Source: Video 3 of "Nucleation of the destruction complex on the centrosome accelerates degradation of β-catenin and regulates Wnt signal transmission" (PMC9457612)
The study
The authors tag Wnt pathway proteins at their own genes in human 293T cells and use light-controlled proteins to ask how the destruction complex, which controls β-catenin stability, is organised in living cells and how this relates to Wnt signalling.

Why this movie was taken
It is a zoomed view of cells from Video S2, which compares unstimulated and blue-light-stimulated cells. The cells carry tdmRuby3 knocked in at CTNNB1, so the grey signal reports endogenous β-catenin, and lentiviral Cry2-LRP6c, a Wnt co-receptor fragment that clusters reversibly in blue light and switches the pathway on. Live spinning-disk confocal; single greyscale panel. White arrows mark β-catenin puncta. The blue square probably means light on; it is absent in the first frame, and when it appears is not stated. On-microscope stimulation was 455 nm, 2 s pulses every 30 s. The printed clock runs from 0 to 15 hrs; frame interval and scale are not given.

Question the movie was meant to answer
Do the amount and distribution of β-catenin, including the puncta, change when LRP6c is clustered by light, and if so how and when?

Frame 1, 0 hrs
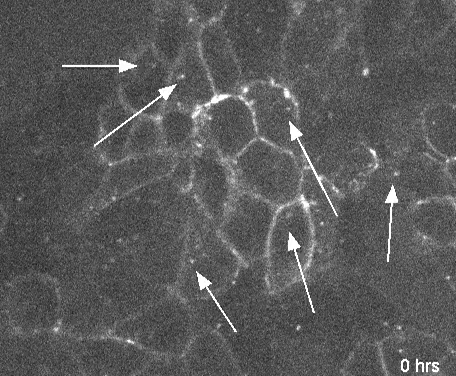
These 293T cells hold β-catenin in separate pools with different fates. At cell contacts it binds cadherins and links them through α-catenin to actin, where it is relatively stable. Free β-catenin in the cytoplasm is normally short-lived: Axin and APC scaffold CK1α and GSK3β, which phosphorylate it so that it is ubiquitinated and degraded by the proteasome. In other work, clustered LRP6 recruits Axin and inhibits GSK3β, so new β-catenin escapes degradation, accumulates and enters the nucleus to act with TCF/LEF. Here, light clustering of Cry2-LRP6c should trigger that step without Wnt ligand.

At 0 hrs, with no light marker shown, the cells look Wnt-off. Endogenous β-catenin outlines the cell borders, most strongly at some contacts in the central group, while cell interiors stay dim and no nucleus stands out as enriched, consistent with continuous destruction of the free pool. Against this low background, several cells carry small, mostly faint cytoplasmic puncta, including those at the arrows, often only one or a few per cell. These are probably sites where β-catenin is concentrated with destruction-complex scaffolds, perhaps near the centrosome, but β-catenin alone cannot identify them; endocytosed junctional material is another possibility. Brighter spots along borders probably belong to the adhesion pool.

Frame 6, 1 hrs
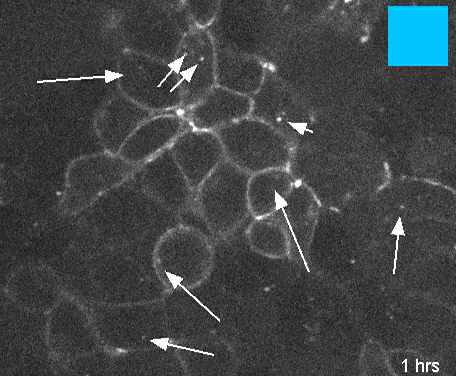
The cells have been under the light marker since early in this hour, yet β-catenin does not visibly accumulate: interiors stay dim and no nucleus stands out. The darker overall background is shared with cell-free areas, so it does not show protein loss. A lag is plausible even if Cry2-LRP6c has already clustered, because blocking destruction raises the free pool only as fast as new β-catenin is made. The small puncta persist, one or two per marked cell, but flicker in and out of view, so the light has neither clearly dissolved nor enlarged them. They probably still concentrate β-catenin at scaffolds.

Meanwhile the cells keep cycling. The marked elongated cell at the lower edge of the central group rounds up, pinches in the middle and separates into two daughters, outlined by membrane-associated β-catenin. Another cell below the group then rounds, probably entering mitosis. Bright spots at multicellular junctions shift as neighbours rearrange, best explained by adhesion remodelling rather than Wnt activation.

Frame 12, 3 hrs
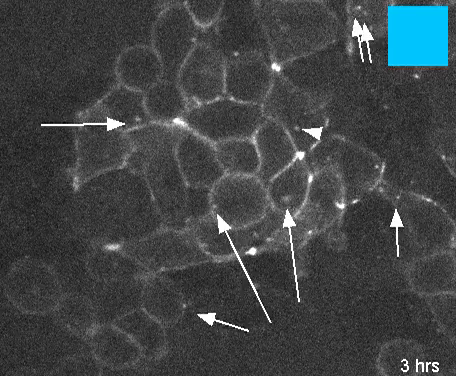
The free β-catenin pool may be starting to rise, but only unevenly: cytoplasm in a few cells along the lower and left margins of the group is now brighter than the cell-free area beside it, while most interiors stay dim and no nucleus clearly stands out. Slow accumulation as destruction is inhibited would fit, but these cells are also spreading and moving, so thickness or focus could contribute.

The puncta persist, usually one or two per marked cell, with no lasting change in number or brightness, so about two hours of light has not dissolved them. The rounded cell below the group did divide, confirming mitosis. Faint puncta are marked in both daughters soon afterwards, so the structures are inherited or quickly rebuilt, which would suit a centrosomal site without proving it. The daughters then flatten against the group and bright β-catenin collects where they touch, probably a new cadherin contact. A second cell inside the group also divides, and another marked cell is rounding now.

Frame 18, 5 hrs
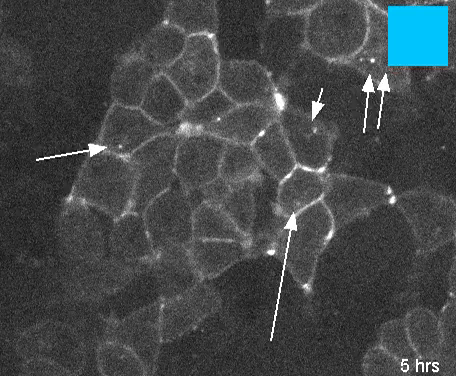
Free β-catenin now appears to be rising more broadly, though still modestly. Most interiors in the central group are brighter than the nearby cell-free area, including cells away from the margins, where more stayed dark at 3 hrs. This strengthens the case for slow accumulation as clustered LRP6c restrains destruction, although movement and focus still contribute and no nucleus clearly exceeds its cytoplasm.

Many puncta persist: the cell at the group's right edge keeps a small, intermittently visible spot, and the upper-right cell keeps its pair. Slightly fewer are marked than before, about five to eight per frame in most of this interval, so the free pool begins to rise while assemblies are still common. They may be inhibited before they are dismantled, though loss of a few cannot be excluded.

The adhesion pool also reorganises. At the right edge, a point-like junction spreads into a longer, bright contact, probably as cadherin–catenin complexes gather along it. The cell that was rounding has probably divided, since a straight new border lies near its former position, while an elongated upper-right cell has rounded, probably for mitosis.

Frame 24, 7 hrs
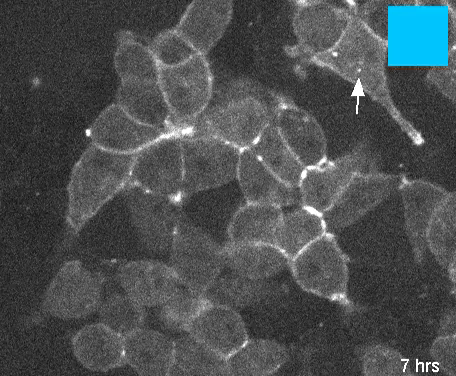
The free β-catenin pool has now risen more convincingly, by nearly half since 5 hrs. Interiors stand above the cell-free areas in nearly every cell, including the spreading upper-right cell and loosely attached cells below the group, where little junctional β-catenin is visible. The gradual rise fits new synthesis outpacing inhibited destruction. Signal fills many cells almost evenly, so β-catenin probably reaches the nucleus as well, but no nucleus is clearly enriched.

Meanwhile the puncta thin out: about six are marked at 5 hrs but only one or two by 7 hrs. The upper-right cell still has two, now farther apart, while the right-edge cell's spot comes and goes. Puncta are therefore becoming scarcer as free β-catenin builds up, as expected if the assemblies dissolve or release β-catenin, although some may have left the focal plane.

The adhesion pool is redistributing: right-side contacts shorten into thick, bright segments as cells pull apart and gaps open inside the group, suggesting cadherin–catenin clustering under tension, while the bright contact to the far-right neighbour fades. The rounded upper-right cell stays round without visibly dividing, weakening my earlier mitotic reading.

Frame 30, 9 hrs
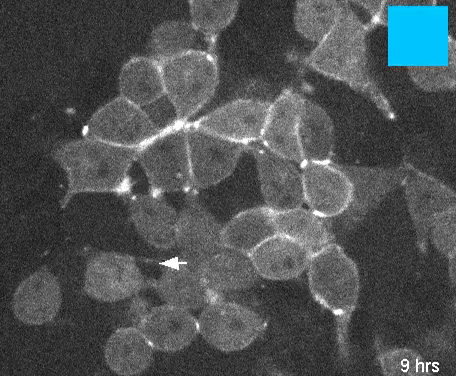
Diffuse β-catenin keeps climbing, by about a quarter since 7 hrs, as expected if synthesis still outruns restrained destruction. Interiors are filled almost evenly, including in rounded, loosely attached cells below the group. Small dark spots inside several cells are probably nucleoli that exclude it, strengthening the case that β-catenin occupies the nucleus at about cytoplasmic levels.

Puncta are now rare, with only one or two marked at a time. The upper-right cell's spots remain detectable until about 8 hrs, then are not seen for the rest of the interval although the cell stays in focus. A spot in a right-hand cell brightens strongly around 8 hrs, then is faint and lost. Dissolution is the likeliest reading, because spots this bright should still stand out against the present cytoplasm, but movement out of the focal plane could explain individual losses.

At the group's right edge, a tapered cell abruptly rounds by 9 hrs, perhaps entering mitosis, while keeping bright cadherin-type contacts. The far-right contact brightens again briefly before weakening. Bright corners beside widening gaps suggest adhesions under tension.

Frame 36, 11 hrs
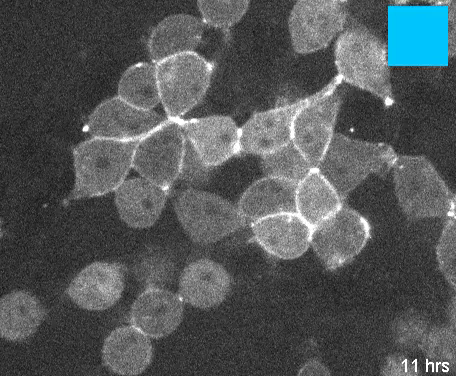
Free β-catenin is still rising, by roughly a tenth to a third across cells since 9 hrs, so synthesis continues to exceed the remaining degradation and no balance has been reached. Loosely attached cells below the group brighten while staying almost evenly filled, with dark, probably nucleolar spots, so their signal owes little to adhesion, though rounding may add some. Nuclei still do not clearly exceed cytoplasm.

Puncta are almost gone: faint ones are marked in two cells just after 9 hrs, then none is marked through 11 hrs. Faint remnants could be hidden by brighter cytoplasm or lie out of focus, but spots as bright as the stronger early ones should be visible, so most assemblies have probably dissolved.

Meanwhile the cells draw into a tighter cluster, perhaps pulled by their contacts. The tailed right-edge cell retracts and rounds against its neighbours, while a group cell touches the upper-right cell, appears to lose the bright contact, extends a protrusion and reconnects by 11 hrs. Bright plaques between them probably concentrate cadherin–catenin complexes under tension. The cell I suggested was entering mitosis elongates between two plaques without dividing, so adhesive reshaping explains its rounding better.

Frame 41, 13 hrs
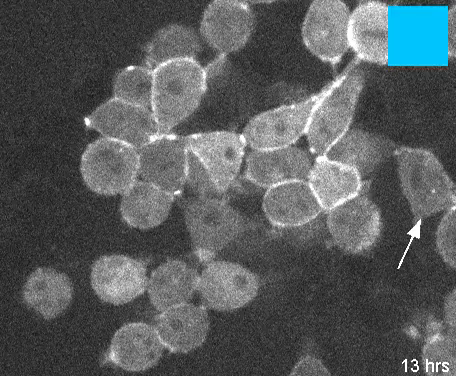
Free β-catenin continues to rise, but more slowly across the wider group, suggesting that synthesis and residual degradation are approaching balance. Cytoplasm and nucleus are still similarly filled. A few puncta are seen again: the separate right-hand cell has small spots early and again by 13 hrs, a cell beneath the left part of the group shows one around 12 hrs, and two appear briefly in a lower-right cell. At most two are marked per frame, far fewer than in the first hours, so sustained light coincides with the loss of most puncta but not all; the remainder could be survivors, re-formed assemblies or spots moving through focus.

The cells apparently keep cycling under stimulation. The upper-right cell rounds up, and a dark band crosses its middle at 13 hrs, possibly a metaphase plate excluding β-catenin. A left-edge cell withdraws its tail, rounds and loses its dark nucleolar spot, which also suggests mitotic entry. Its bright borders weaken, and the left cluster's central junction becomes thinner and more fragmented, so adhesion is being remodelled as cells change shape.

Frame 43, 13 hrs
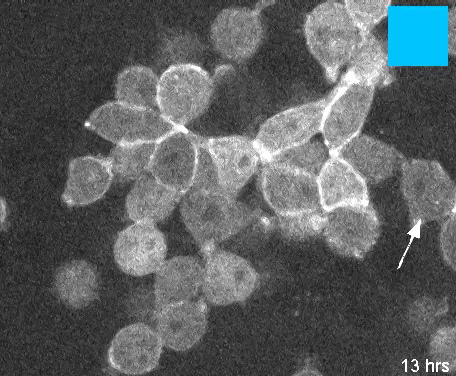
Adhesions are being concentrated into a few load-bearing sites while the free β-catenin pool holds steady. The left cluster's central junction, fragmented when last described, gathers into one bright plaque where several cells meet. Another plaque brightens where the group's two halves join, probably as cadherin–catenin complexes collect under tension. A loosely attached cell from below moves up to touch the cluster.

The upper-right cell keeps its dark midline band, then is replaced by two bodies lying on either side of the band's plane. This supports a metaphase plate and division under sustained stimulation. The rounded left-edge cell becomes smaller as a new profile appears beside it, so it probably divided too; the outer cell then becomes angular.

Diffuse β-catenin shows no clear further rise, and nuclei are not enriched. Puncta remain rare: a small one is marked briefly in the cell beneath the left cluster, and the right-hand cell keeps a faint spot. A few β-catenin assemblies therefore remain late in stimulation, but two-dimensional images cannot distinguish survivors from re-formed ones.

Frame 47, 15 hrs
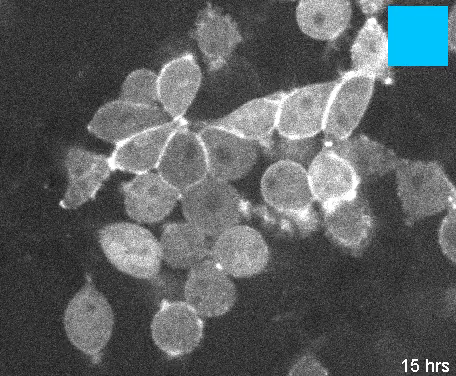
The system ends at its highest free β-catenin level, now changing little: cells remain almost evenly filled, including loosely attached ones, with small, probably nucleolar dark spots and no clear nuclear enrichment. Clustered LRP6c therefore probably still restrains destruction, with residual degradation now nearly balancing synthesis. A cell beneath the left cluster shows a small punctum twice around 14 hrs but none is clear at 15 hrs, and no other is marked. Most of the early assemblies have thus probably dissolved under sustained light, while an occasional one survives or re-forms.

The adhesion pool changes faster. The plaque joining the group's halves opens into a straight contact as the cell beneath rounds away, leaving a chain of cells joined by bright borders, probably cadherin–catenin belts. Farther right, another plaque is drawn out into an isolated bright spot as neighbours separate, suggesting a failing adhesion under tension. Below the rounded cell, a neighbour gives way to irregular bright clumps, perhaps blebbing and death or a change of focal plane.

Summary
In 293T cells, stable β-catenin links cadherins to actin at contacts, while free β-catenin is normally destroyed by the Axin/APC/GSK3β machinery. At 0 hrs β-catenin outlines borders, interiors are dim and many cells hold one or a few small puncta, as expected with Wnt off. The light marker appears within the first hour, but diffuse β-catenin does not visibly rise at once. An uneven increase may begin by 3 hrs; it is broader at 5 hrs and convincing by 7 hrs. It keeps climbing, roughly doubling in loosely attached cells between 7 and 15 hrs, and levels off only from about 13 hrs. This slow rise fits continued synthesis after clustered LRP6c restrains destruction, with a new balance late. β-catenin fills nucleus and cytoplasm about equally, sparing probable nucleoli. As the free pool rises the puncta thin out: about 6 to 11 are marked per frame in the first 3 hrs, one or two by 7 hrs, none around 10–11 hrs and at most two afterwards. Cells divide both early and late under light. Meanwhile the group loosens from a fairly continuous sheet into rounder cells joined by bright, remodelling contacts.

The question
The movie largely answers it. The amount of diffuse β-catenin clearly increases: compare dim interiors at 0 and 3 hrs with filled cells at 9, 13 and 15 hrs. Its distribution shifts from mainly borders and puncta to borders plus cytoplasm and probably nucleus, without clear nuclear enrichment. Most puncta disappear, mainly between about 5 and 10 hrs and after the diffuse rise has begun, although a few are seen until about 14 hrs. Brighter cytoplasm can hide faint spots, but spots as bright as the stronger early ones would still be visible. The companion movie supports a light effect: unstimulated cells from the same well stay dim and in a sheet for 15 hrs and keep most isolated spots (a fall of about a third), while the stimulated field loses at least four-fifths of its brighter ones. Dissolution is therefore the best reading, though focus and cell rounding may account for part of the loss. Neither movie shows LRP6c clusters or scaffolds, so β-catenin may have left a scaffold that remains, and illumination of cells without Cry2-LRP6c is not shown.

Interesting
1. Puncta usually number one or two per cell, appear in both daughters soon after division, and one pair moved apart. They could be associated with centrosomes, where APC has also been found (PMC4880864). Confidence is low to moderate; image β-catenin with a centrosome marker and tagged Axin or APC, in three dimensions, which would also show whether the scaffold dissolves with β-catenin's spot.

2. Cells round up, gaps open and adhesion concentrates into thick plaques as free β-catenin rises, whereas unstimulated cells do not do this. Pathway activation might alter contractility or adhesion, but phototoxicity could do the same. The change is clear and its cause uncertain; illuminate cells lacking Cry2-LRP6c, and stain for E- or N-cadherin and active myosin.

3. β-catenin rises without clear nuclear enrichment, whereas Wnt3A raised nuclear β-catenin faster than the rest in the first hour in HEK293T cells (PMC4108056). Cytoplasmic partners may retain it, TCF/LEF sites may bind too little to create a visible excess, or a small early shift may be missed here. Confidence is moderate, since no nuclear marker is present; add one, measure the nuclear-to-cytoplasmic ratio alongside a live TCF reporter, and deplete APC or Axin.

